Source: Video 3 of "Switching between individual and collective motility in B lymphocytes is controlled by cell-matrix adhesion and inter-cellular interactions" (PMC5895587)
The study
The authors film human B cells (the EBV-transformed JY line, and primary blood B cells) on surfaces coated with collagen IV or fibronectin, and ask how contact with the matrix and with other cells relates to single-cell and group movement.

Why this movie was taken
It illustrates the automatic tracking software used on crowded cultures (seeded at about 1000 cells per square mm), with a cluster-size colour classifier and a fusion/fission counter. Bright-field imaging, 10x objective; no fluorescent marker is mentioned for these recordings. The opening card reads "Jy cells over collagen IV, recording length 5 min" and gives the event code: green cell = appearance; black mark = disappearance; red outline = cluster fusion; blue line = cluster fission. Size classes in the paper are single cells, 2-5, 6-9 and 10 or more; their colours are not given in the text. Later parts may show other conditions or longer recordings; this is unsure. Scale bar 50 µm as printed; frame interval unsure; no clock in the frames seen.

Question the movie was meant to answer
How do cells and clusters meet, join or separate over time, and can software detect these events?

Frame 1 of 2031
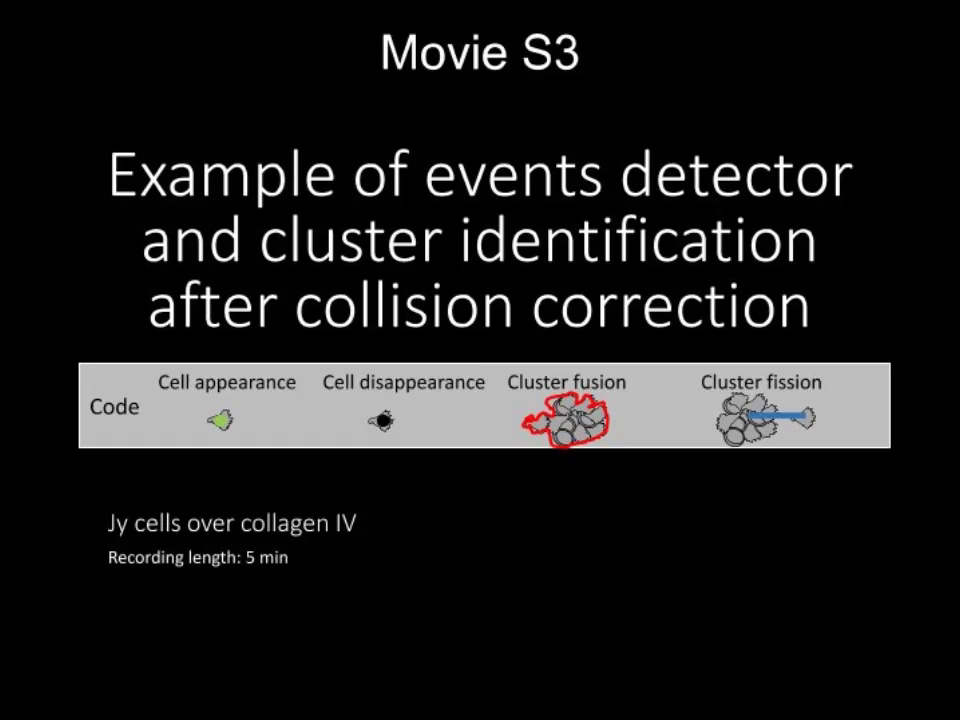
The system is a crowd of human JY B cells, EBV-transformed lymphoblasts that crawl on collagen IV, a basement-membrane protein, and also stick to one another. In other work, lymphocytes move in an amoeboid way: actin polymerisation pushes the front out, myosin contraction retracts the rear, and integrins or weaker contacts provide grip. JY cells are also known to aggregate when the integrin LFA-1 on one cell binds ICAM-1 on its neighbour. Each cell is therefore probably held between two competing attachments, to the matrix and to other cells, while its own motility can carry it into a cluster or pull it away.

The experiment asks how often these encounters join or separate groups. "Fusion" here means that cells or clusters come into contact and are counted as one group, with each cell keeping its own membrane; "fission" means detachment, not cell division. Appearance and disappearance need not mean birth or death, since a cell may cross the field edge or be lost by the tracker. Five minutes is long enough for crawling and contact changes, but too short for proliferation to reshape the population.

No living cells are visible yet: this card shows only drawings of the events, so the culture's starting state remains unknown.

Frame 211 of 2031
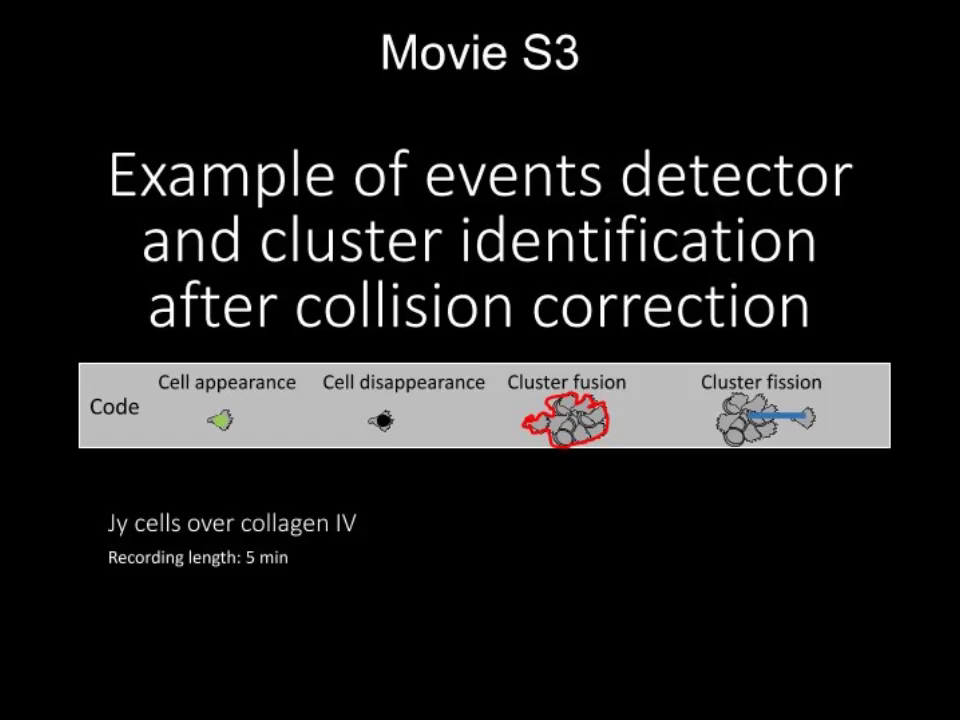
The JY cells have not yet come into view: the same title card still holds, so this interval tells us nothing about their crawling, adhesion or clustering, and these frames should not be counted as part of the cells' five minutes.

The card's phrase "after collision correction" does bear on how later events should be read. When two unlabelled B cells press together, bright-field contrast may not resolve the boundary between their membranes, so two cells can briefly pass for one object. The correction is probably meant to keep each cell's identity through such contacts. Even so, a counted fusion would show only that cells came close enough to be grouped. A brief collision and a bond held by adhesion molecules could look alike at first, and how long the partners stay together, or whether they move as a unit, would help tell them apart.

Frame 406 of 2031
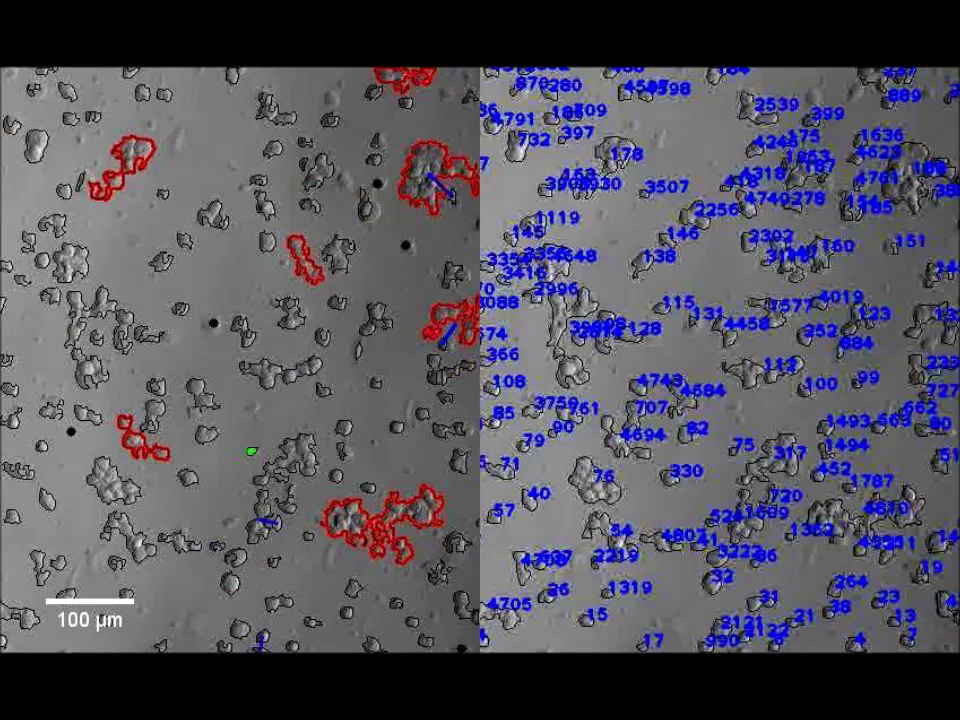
The JY cells are now visible as a mixed population of single cells and irregular clusters, and their contacts are being made and broken side by side. A typical update of the recording, roughly 6 s if the clip covers its 5 min evenly, carries a dozen or so fusion outlines and about as many fission lines, while the number of separate outlines stays near 130 without a trend. The population therefore looks like an exchange between groups rather than steady collapse into one aggregate. Near the upper edge of the field, a large group is flagged for fusion and fission together. In the lower part, neighbouring groups link into a chain, come apart more than once, and are outlined together again in the current frame.

Many isolated cells (15, 26, 57) shift by less than about one cell diameter, while clusters change outline and neighbours repeatedly. Grip on collagen IV probably holds some cells, while actin-driven protrusion brings others within reach and contraction may pull weak contacts apart; none of these forces is visible here. Group 76 loses its number during merging and later regains it, so some identities survive contact. Labels nevertheless climb from about 200 to about 4,800, and a lone cell (138) is once marked as a fusion, so many flagged events are probably outlines breaking or briefly touching.

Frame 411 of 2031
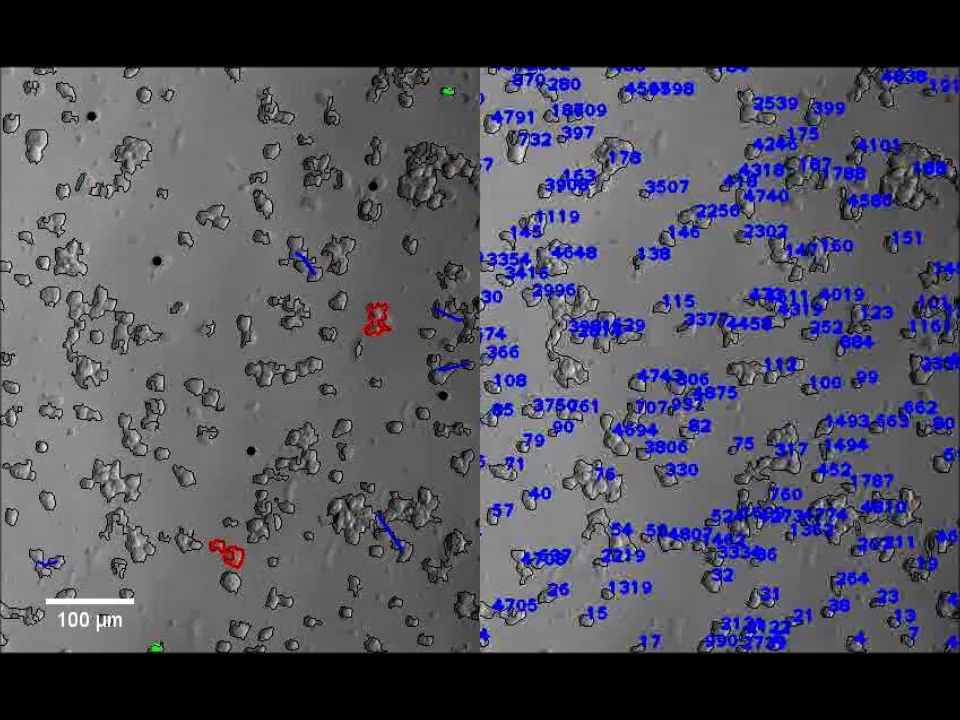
Several of the B-cell groups just counted as fused come apart again, so many contacts here are brief touches rather than firm bonds. The lower chain separates into neighbouring groups, a pair above mid-field is marked for fusion and then fission, and a cell at the edge of group 4694 becomes separate as 3806. All this happens in one update of the recording, probably about 6 s. The cell bodies shift little in that time, so small protrusions and retractions at their margins probably make and break the links. Flickering outlines could produce some of the same counts.

Other contacts last: group 76 stays together while its edge changes shape, and a thin strand, probably one or more stretched cells, still joins two larger groups near 2996. Adhesion there may be stronger, perhaps through LFA-1 and ICAM-1. Cell 138 is scored as a disappearance, but a faint body remains at its place and the corrected labelling keeps its number. Its sudden shrinkage is therefore a failure of outlining, not real contraction or death, though the loss of contrast may mean that the cell has lifted slightly.

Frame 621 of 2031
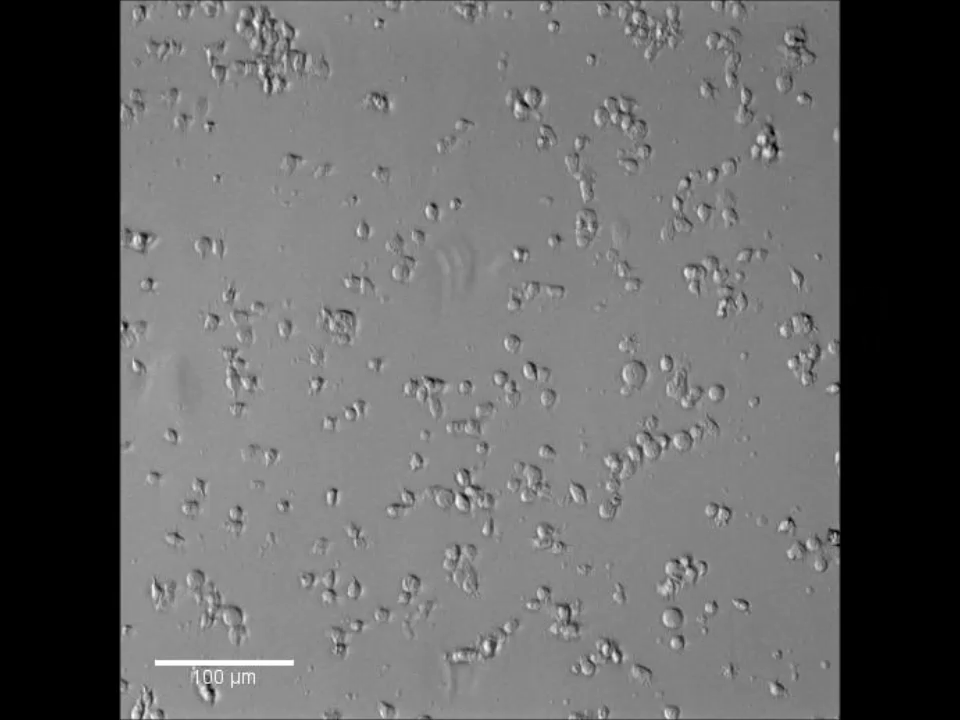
The JY cells now belong to a new recording on collagen IV, lasting 12 h, so their arrangement says nothing about the fate of the earlier clusters. Many cells are single or in small groups, a few form compact clusters, the largest of them a raised group of roughly 25 cells at the upper edge of the field, and others line up as chains, such as the curved row of rounded cells right of centre. Some aggregation therefore precedes the start of filming. Chains may form when cells join at the ends of a group, or when a crawling cell keeps hold of the one behind it; a still view cannot tell which.

The cells also differ in shape. Some are smooth and round, so probably weakly attached, while others are tapered or have ragged margins, which suggests protrusions gripping the matrix. A few round cells reach about 18 µm, well above their neighbours, and could be rounding up before division, though swelling or cell-to-cell variation would look similar. Over 12 h, unlike the 5 min clip, division and death could change group sizes, so growth of a cluster need not mean fusion.

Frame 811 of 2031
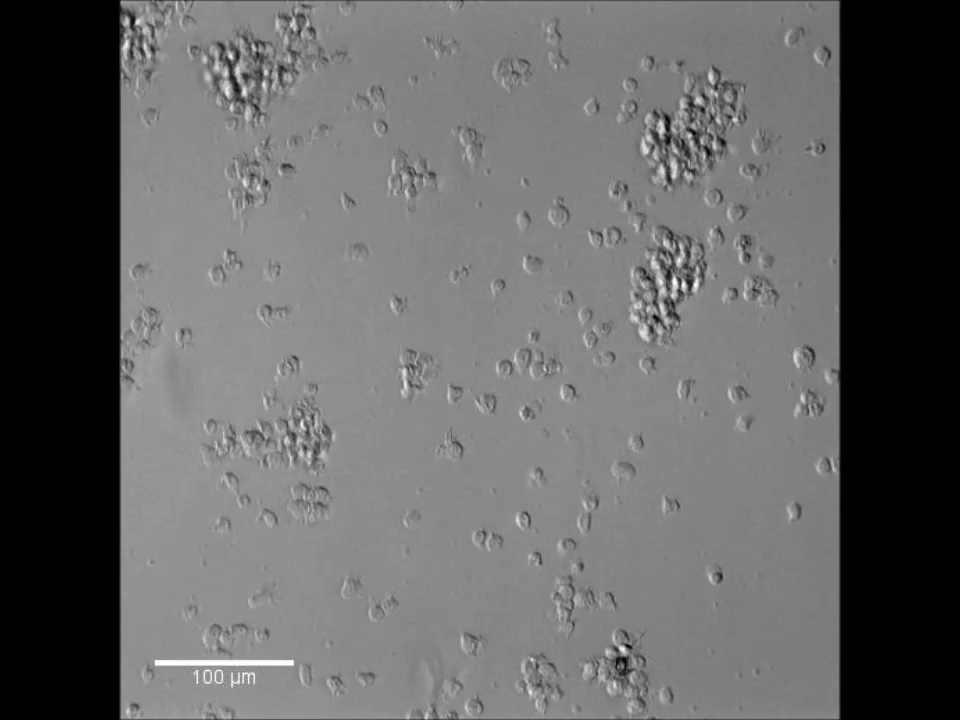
The B cells have gathered into larger, tighter aggregates, so on this longer timescale joining outweighs separation, unlike the even exchange in the 5 min clip. The curved chain breaks up or is absorbed early. Intermediate groups then form, shift and reshape repeatedly, until two compact masses of tens of cells lie close together on the right. The lower mass forms when two neighbouring groups meet and round up, and the upper one, now two-lobed, enlarges when groups beside it are drawn in, apparently within one sampled step of about 15 min. The cluster at the upper edge, present from the start, roughly doubles as well, and a smaller aggregate gathers near the left.

Growth is not one-way: midway, a broad group on the right loosens and its members scatter nearby before regathering. Stronger relief in the big clusters suggests cells packed or piled against one another, with cell-cell adhesion, perhaps LFA-1 to ICAM-1, outcompeting grip on collagen IV. Many single cells with ragged margins remain outside, probably still crawling and available to join. Division and traffic across the field edge may also contribute.

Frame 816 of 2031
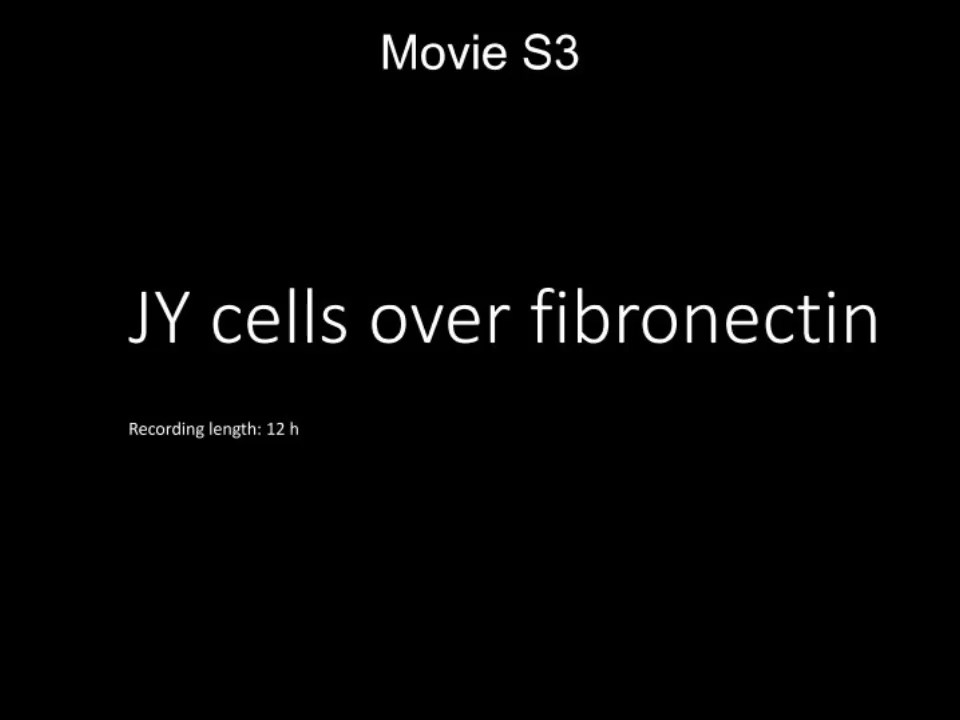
The JY cells are out of view as the collagen IV recording ends, so the compact masses have been left behind, not dispersed. The next culture is on fibronectin, again for 12 h, which makes the matrix the intended difference and allows slow aggregation to be compared over the same duration.

Fibronectin offers B cells a different grip. In other work, JY cells bind it through α4 integrins, notably α4β7, whereas collagen IV is usually gripped by other receptors, such as α1β1 or α2β1, where a cell expresses them. Cell-cell adhesion through LFA-1 and ICAM-1 does not need either matrix. If fibronectin holds the cells more firmly, they might spread and stay apart; if it gives just enough traction, they might crawl faster and meet more often. Starting density and initial clustering will need checking before any difference is credited to the matrix.

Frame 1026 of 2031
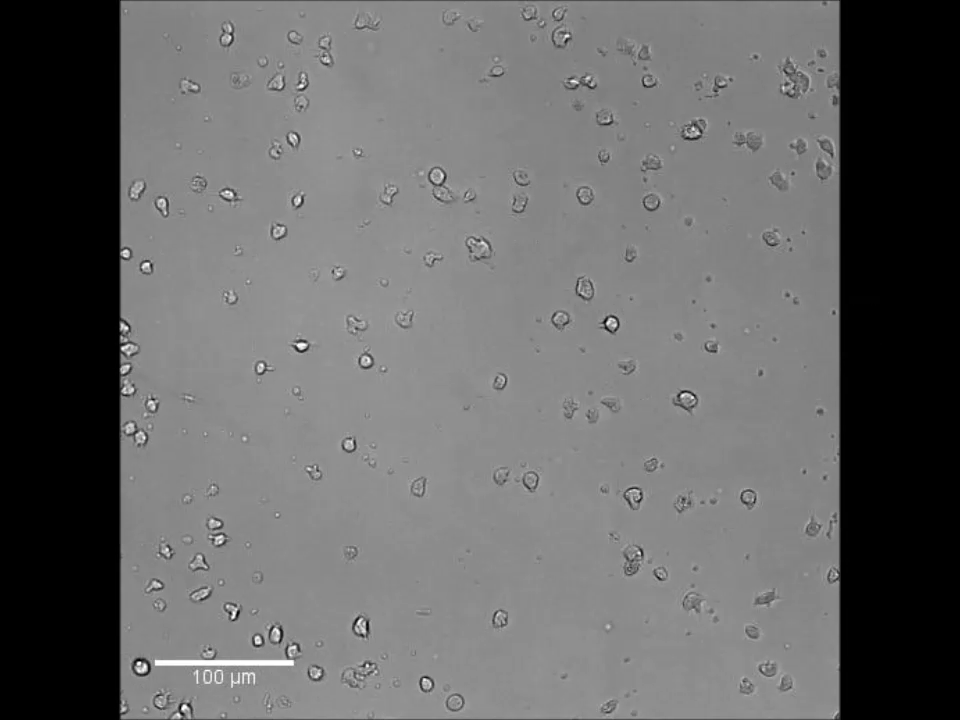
The JY cells on fibronectin are mostly single or in pairs, with one small ragged group of several cells near the upper right and none of the compact masses seen late on collagen IV. With no earlier view of this culture, it is not yet clear whether they are failing to aggregate or have simply not met. The field holds very roughly 500 cells per square mm, about half the stated seeding density, which alone would make encounters rarer.

Many cells seem to be engaging the matrix. Some have a round body with one blunt extension, a polarised lymphocyte shape, though a still cannot show whether it is a leading protrusion or a trailing uropod. Others carry thin spikes or several lobes, probably from actin-driven protrusion with integrin grip, perhaps α4β7. Flat, faint cells may be well spread, or dying. The smooth round ones are probably loosely attached. Small particles among them could be shed cell fragments.

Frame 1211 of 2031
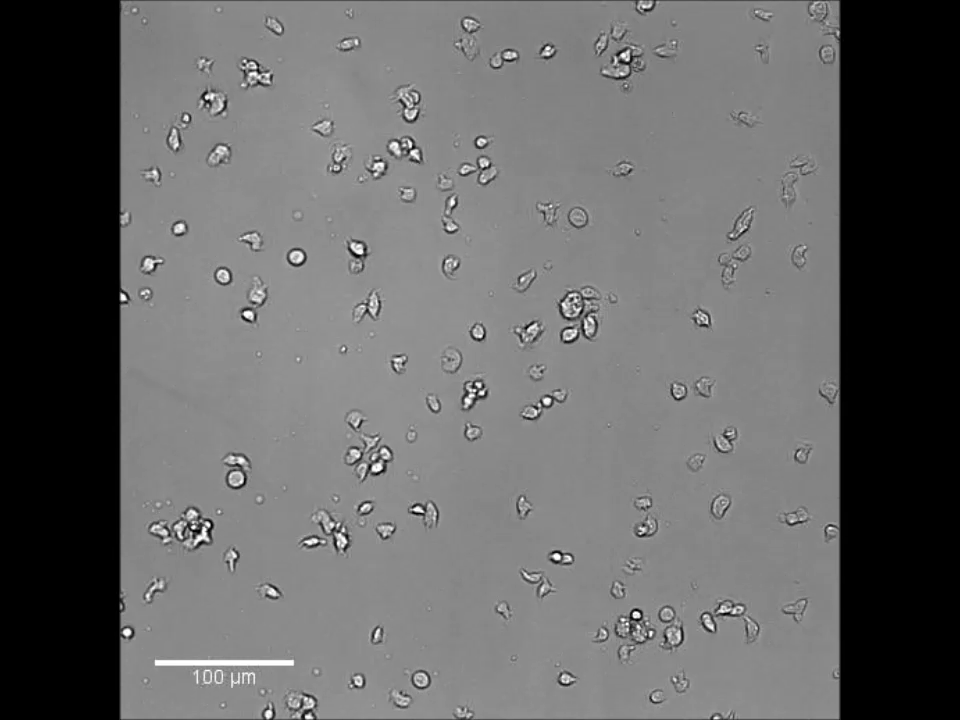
The JY cells on fibronectin are now meeting and forming small, loose clusters, most of them temporary, so the earlier sparseness was not a failure to aggregate. The largest group, roughly 15 cells near mid-field, gathers partway through, holds for an hour or two if the 12 h are evenly sampled, then loosens and is not recognisable later. By contrast, a small grainy clump in the lower right keeps reappearing near the same place for about three hours while single cells touch and leave its edge. By the current frame, several scattered groups of about 4 to 10 cells exist instead, without the compact masses seen late on collagen IV.

Cells change position and shape extensively, and many are now tapered, crescent-shaped or lobed, fitting active crawling with protrusion at the front and contraction behind. Integrin traction on fibronectin, perhaps through α4β7, probably both brings cells together and helps pull weak cell-cell bonds apart. Lower density could also limit cluster size, so the matrix cannot yet take the credit. Some grainy, swollen bodies within clusters may be dying cells or tightly overlapping ones.

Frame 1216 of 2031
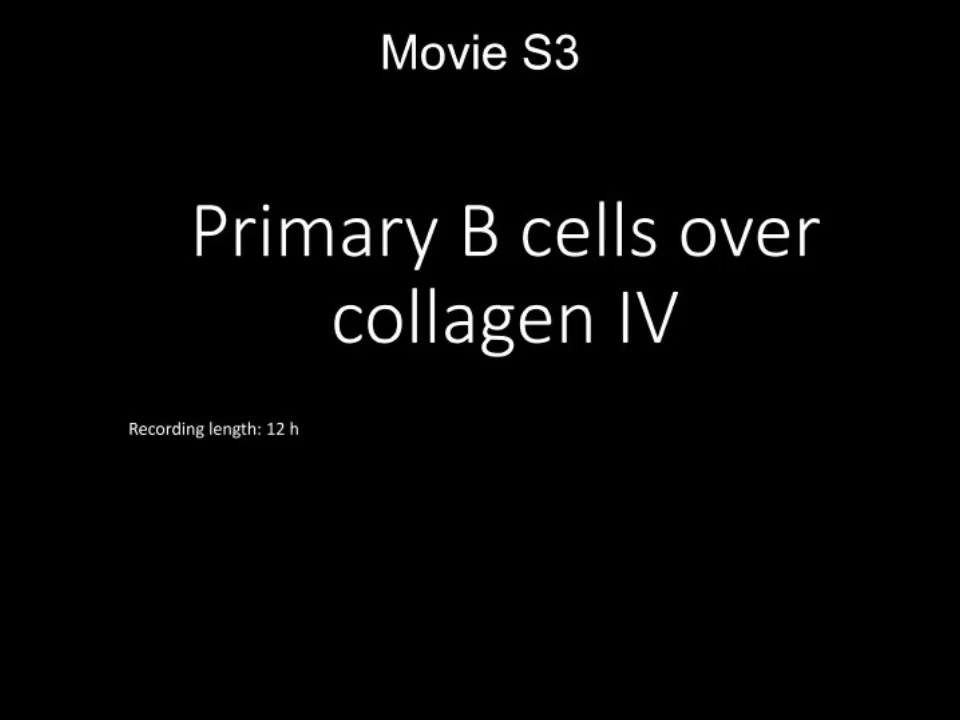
The JY cells end their fibronectin recording still scattered among small, loose groups, so 12 h there did not yield the compact masses seen on collagen IV. In their last view, most cells have changed place or shape. The group in the lower left now forms an irregular string of about ten cells, with a smooth round cell and its partner close beside it, so contacts are still being rearranged, while a grainy group in the lower right holds its place.

The next culture is primary B cells on collagen IV for 12 h, which keeps the matrix of the first JY culture and changes the cell. In other work, EBV's LMP1 raises LFA-1 and ICAM-1 and makes transformed B cells clump (PMC5705804), whereas resting blood B cells are smaller, carry less ICAM-1 and rarely divide. They will probably cluster less, though activation, density and poor survival in culture could alter that. None are visible yet.

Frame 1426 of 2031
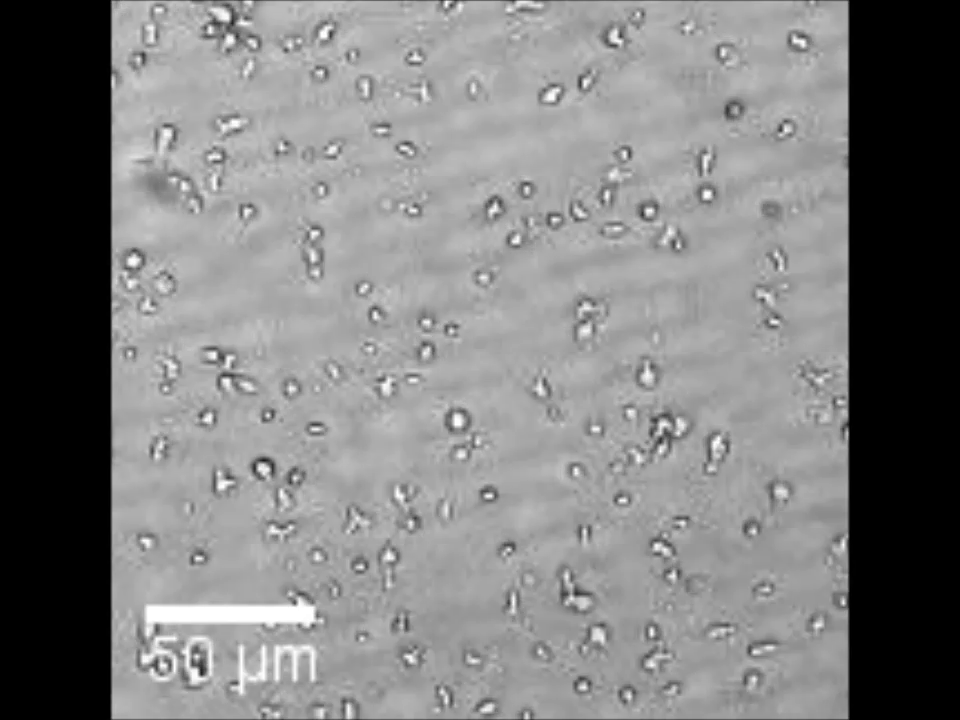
The primary B cells on collagen IV are mostly single or in pairs, with a few short chains and small, grainy groups, such as those right of centre and at the upper left. By the printed bar, most are about 5-7 µm across, much smaller than JY cells, as expected for resting blood B cells with little cytoplasm. The field holds very roughly 150 bodies, or some 3000 per square mm if the bar is right, so neighbours are plentiful. This is the opening of the recording, so the limited clustering probably shows only that the cells have just begun to meet, and it says little yet about the strength of their cell-cell adhesion.

Many are elongated, triangular or forked, so they are probably polarised and extending actin-driven protrusions over the collagen. Smooth round cells are probably loosely held, and the smallest bodies may be shrunken, dying cells or fragments. With no earlier view of this culture, neither crawling nor cluster growth can yet be judged.

